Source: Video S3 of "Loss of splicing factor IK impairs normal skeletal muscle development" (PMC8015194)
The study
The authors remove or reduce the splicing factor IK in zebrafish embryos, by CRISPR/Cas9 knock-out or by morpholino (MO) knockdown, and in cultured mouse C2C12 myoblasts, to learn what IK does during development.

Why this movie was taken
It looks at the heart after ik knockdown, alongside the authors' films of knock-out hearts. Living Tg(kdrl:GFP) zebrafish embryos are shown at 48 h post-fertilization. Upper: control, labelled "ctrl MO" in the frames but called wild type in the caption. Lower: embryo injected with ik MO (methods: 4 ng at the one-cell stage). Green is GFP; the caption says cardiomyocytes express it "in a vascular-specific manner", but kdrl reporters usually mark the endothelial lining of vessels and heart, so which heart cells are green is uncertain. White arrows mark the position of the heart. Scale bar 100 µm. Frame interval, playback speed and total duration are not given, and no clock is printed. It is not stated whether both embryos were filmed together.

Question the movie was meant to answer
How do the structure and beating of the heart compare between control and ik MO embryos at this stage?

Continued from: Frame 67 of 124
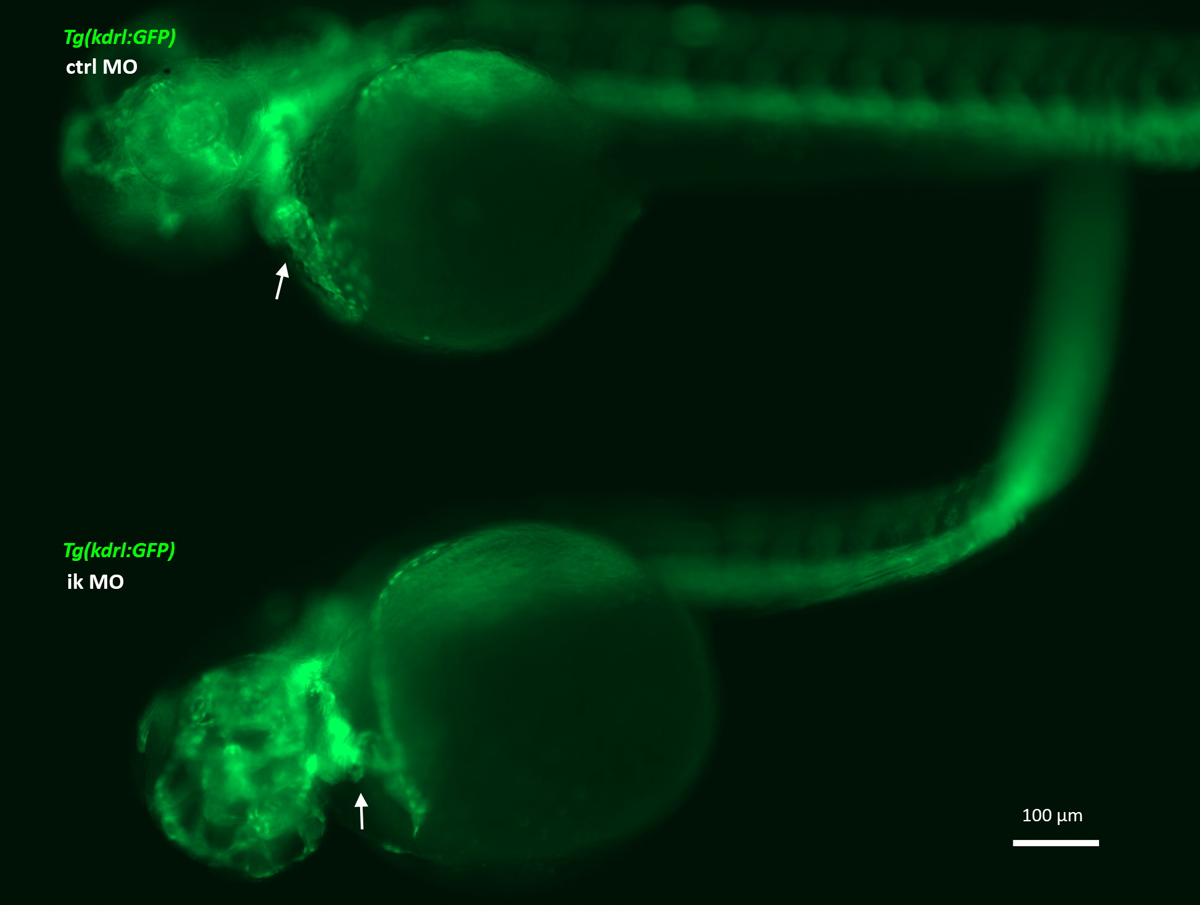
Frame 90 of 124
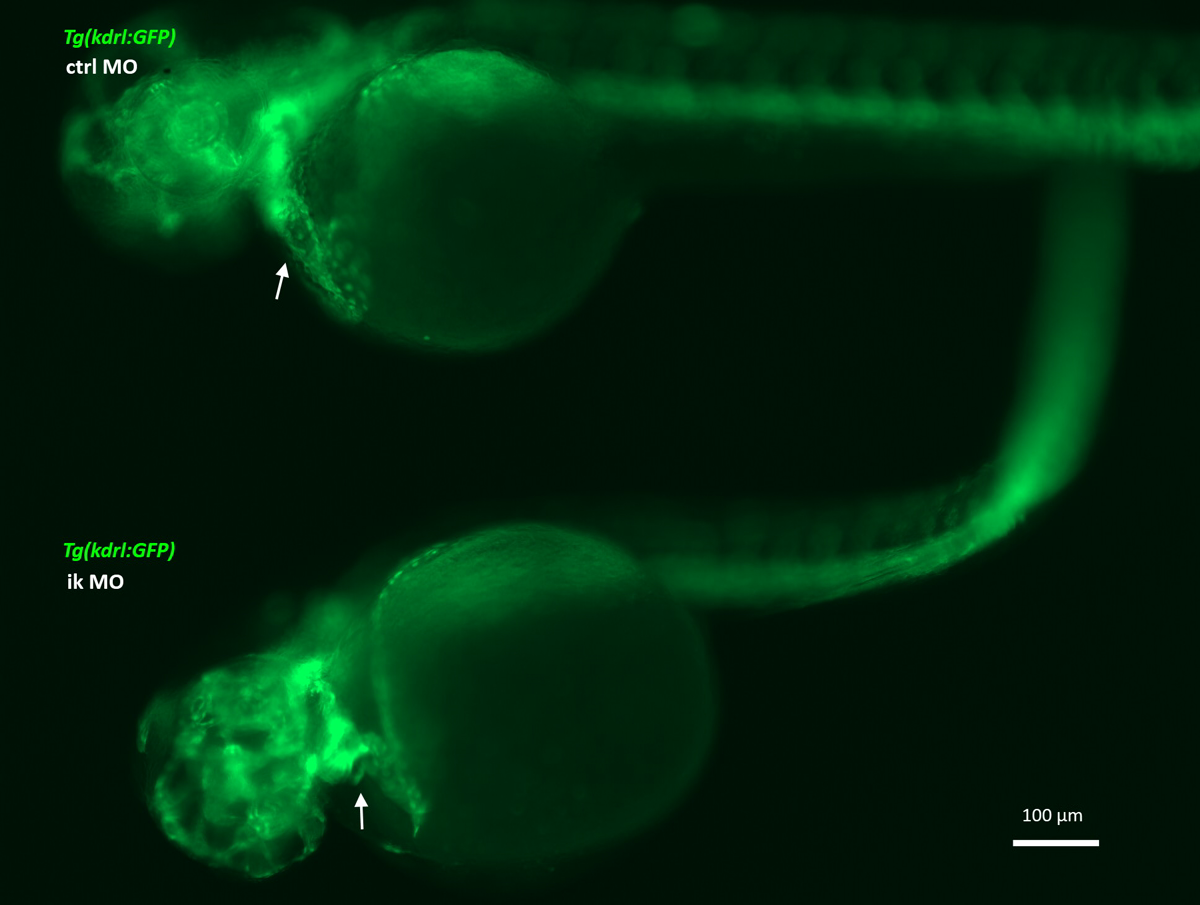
Both hearts keep beating, with no lasting change in form, so the contrast between them persists. The control ventricle, full in the earlier frame, has now emptied: its outer margin is drawn in by about 9 µm, its kdrl:GFP-positive lining sits close to the arch vessels, and the speckled yolk-side lining stands open around a dark lumen. The atrium is thus refilling while the ventricle contracts, and this repeats about every 3.6 frames.

In the ik morphant, the head-side lining is swollen and reaches toward the yolk-side strand around a dark-edged hollow, while the ring of small cells has reopened from the collapsed bridge of the earlier frame. This is another familiar phase of its cycle of about 4.2 frames. The strand stays narrow and its tip fixed, so repeated beating has neither rounded out the heart nor visibly worn it down. The regular recurrence and the yolk-to-head order favour a real, coordinated beat, although its output is unknown.

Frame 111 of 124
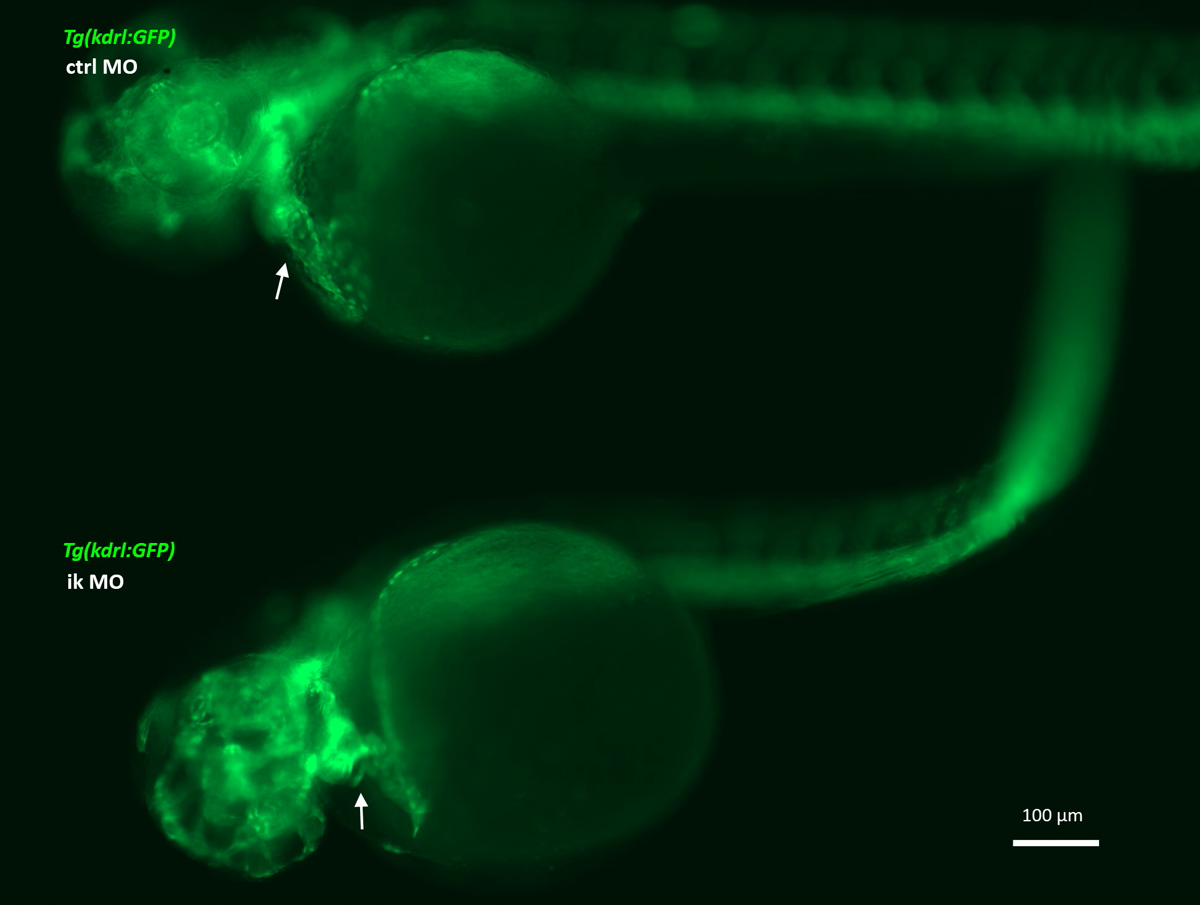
Both hearts are still beating near the end of the film, and neither has changed its lasting form. The control ventricle, emptied in the earlier frame, has refilled and is early in its next contraction: its outer margin is out by about 8 µm more than before, and its kdrl:GFP-positive lining is gathered into a bright mass. The yolk-side lining is open around a lumen in both frames, so the atrium's own squeeze fell between them.

In the ik morphant, the lining beside the head vessels has returned almost to its earlier shape, swollen around a dark-edged hollow with the ring of small cells open toward the narrow strand. It still passes through the same sequence about every 4.2 frames, the yolk-side ring closing before the head-side lining swells. Rhythm and sequence therefore persist without progressive failure over this film. Whether the narrow heart pumps enough blood stays untested, because the reporter marks the lining and not blood cells.

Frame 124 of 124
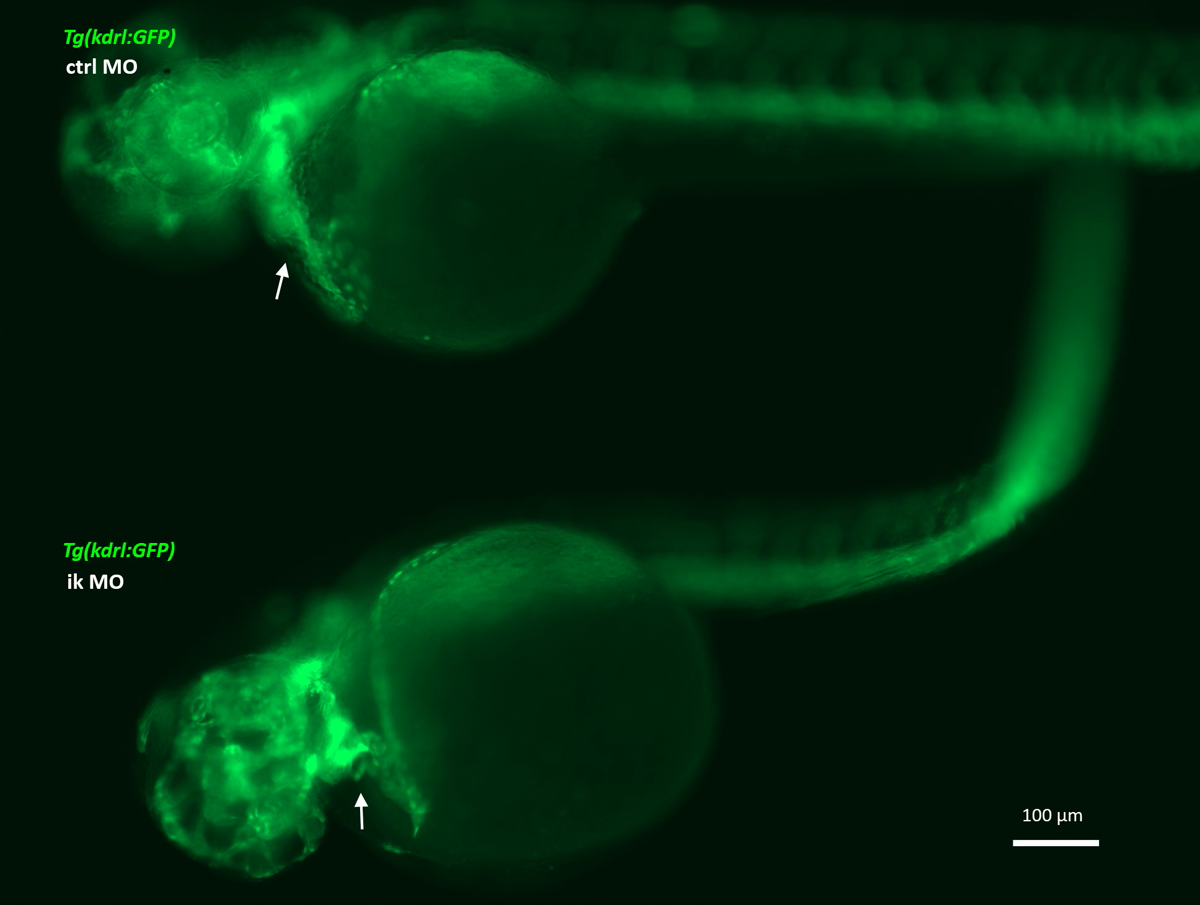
Both hearts are still beating as the film ends, each with the form it had at the start. The control atrium has contracted: the yolk-side kdrl:GFP-positive lining, open around a lumen in the earlier frame, is now a narrow bright band. The ventricle, which has emptied since then and is refilling, shows a smooth, blurred outline bulging toward the pericardium. This is the atrium filling the ventricle, though focus may contribute to the blur.

In the morphant, the head-side lining is drawing in from its swollen state and the ring of small cells toward the narrow strand is open. It closes, swells and re-forms within about 4.2 frames, with the yolk-side part leading. Knockdown therefore leaves a rhythmic, sequential beat in a heart of abnormal shape.

The morphant's tail meets the control trunk without a seam, so both were probably filmed together. Over the whole film the control cycle is 3.64 frames and the morphant cycle 4.23, so this morphant heart probably beats about 14% more slowly.

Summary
The zebrafish heart at 48 h normally pumps by alternating chambers: the atrium fills the ventricle, which then ejects toward the arch arteries. In other kdrl reporter lines the label lies in the endocardium, inside the muscle layer [PMC12448204], so muscle action is inferred here from how the lining moves. In the control, the yolk-side lining closes to a narrow band (frames 4 and 124), and the head-side outline swells (frames 1, 4, 5 and 67). That outline then draws in by about 10 µm as the yolk-side lumen reopens (frames 2, 3, 46 and 90). This is probably atrial filling followed by ventricular ejection. The cycle repeats every 3.64 frames, about 34 times, without fading.

In the ik morphant, the yolk-side part is a narrow strand with a fixed tip. Nearer the head, a ring of small cells collapses into a bridge (frames 4 and 25), the head-side lining swells (frames 5, 90 and 111), then it draws in as the ring reopens (frames 2 and 3). This repeats every 4.23 frames. Neither heart changes its lasting form. No clock is given, so rates in seconds are unknown.

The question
The movie answers partly. Structure differs in this pair: the control has a clear two-part heart along the yolk, while the morphant heart has a thin, tapering yolk-side strand, about 30 µm wide by the scale bar, and a dark gap suggesting pericardial swelling. Both hearts beat rhythmically, and in both the motion passes from the yolk side toward the head. The morphant beat is about 14% slower, if the embryos were filmed together and sparse sampling has not aliased the rates; a seamless background and the normal yolk-to-head order support this. The authors' knock-out films, with both embryos in view, show the same trend: about 23% slower at 2 days and 18% at 3 days. Weak contraction is not shown, because the moving area is similar in the two hearts and local excursions reach at least 10 µm in each. Blood flow, chamber volume and muscle are not reported, and only one embryo per group is shown.

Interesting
1. The morphant heart is misshapen but keeps its order of contraction. In both embryos motion fades toward the yolk end, so the fixed tip alone is not a defect; the narrowness of the strand is. Pericardial swelling might stretch it, or the inflow part may be small. In ik mutants, other work found normal heart looping at 2 days [PMC10612314], so looping direction is probably not the problem. Confidence is moderate for the pattern and low for the cause. Fast volumetric imaging of myl7 and kdrl reporters with blood-cell tracking would measure output.

2. The morphant head vessels form a coarse mesh around dark spaces, unlike the control. Endothelium forms with reduced IK, but patterning or remodelling may be disturbed. Confidence is low, since head angle and focus differ. Confocal stacks of matched views, compared with flow-stopped tnnt2a morphants, would test this.

3. The morphant body bends sharply toward its dorsal side. In other work, body curvature in ik morphants was rescued by ik mRNA, and largely by mRNA for the cilia gene ofd1 [PMC10612314]. That argues against a simple off-target effect and suggests that ciliary defects contribute; ik mutants there curved ventrally, so direction may vary. Confidence is high for the bend and moderate for a ciliary cause. Whether the heart defect is secondary needs heart-restricted ik rescue, or ofd1 rescue scored in the heart.

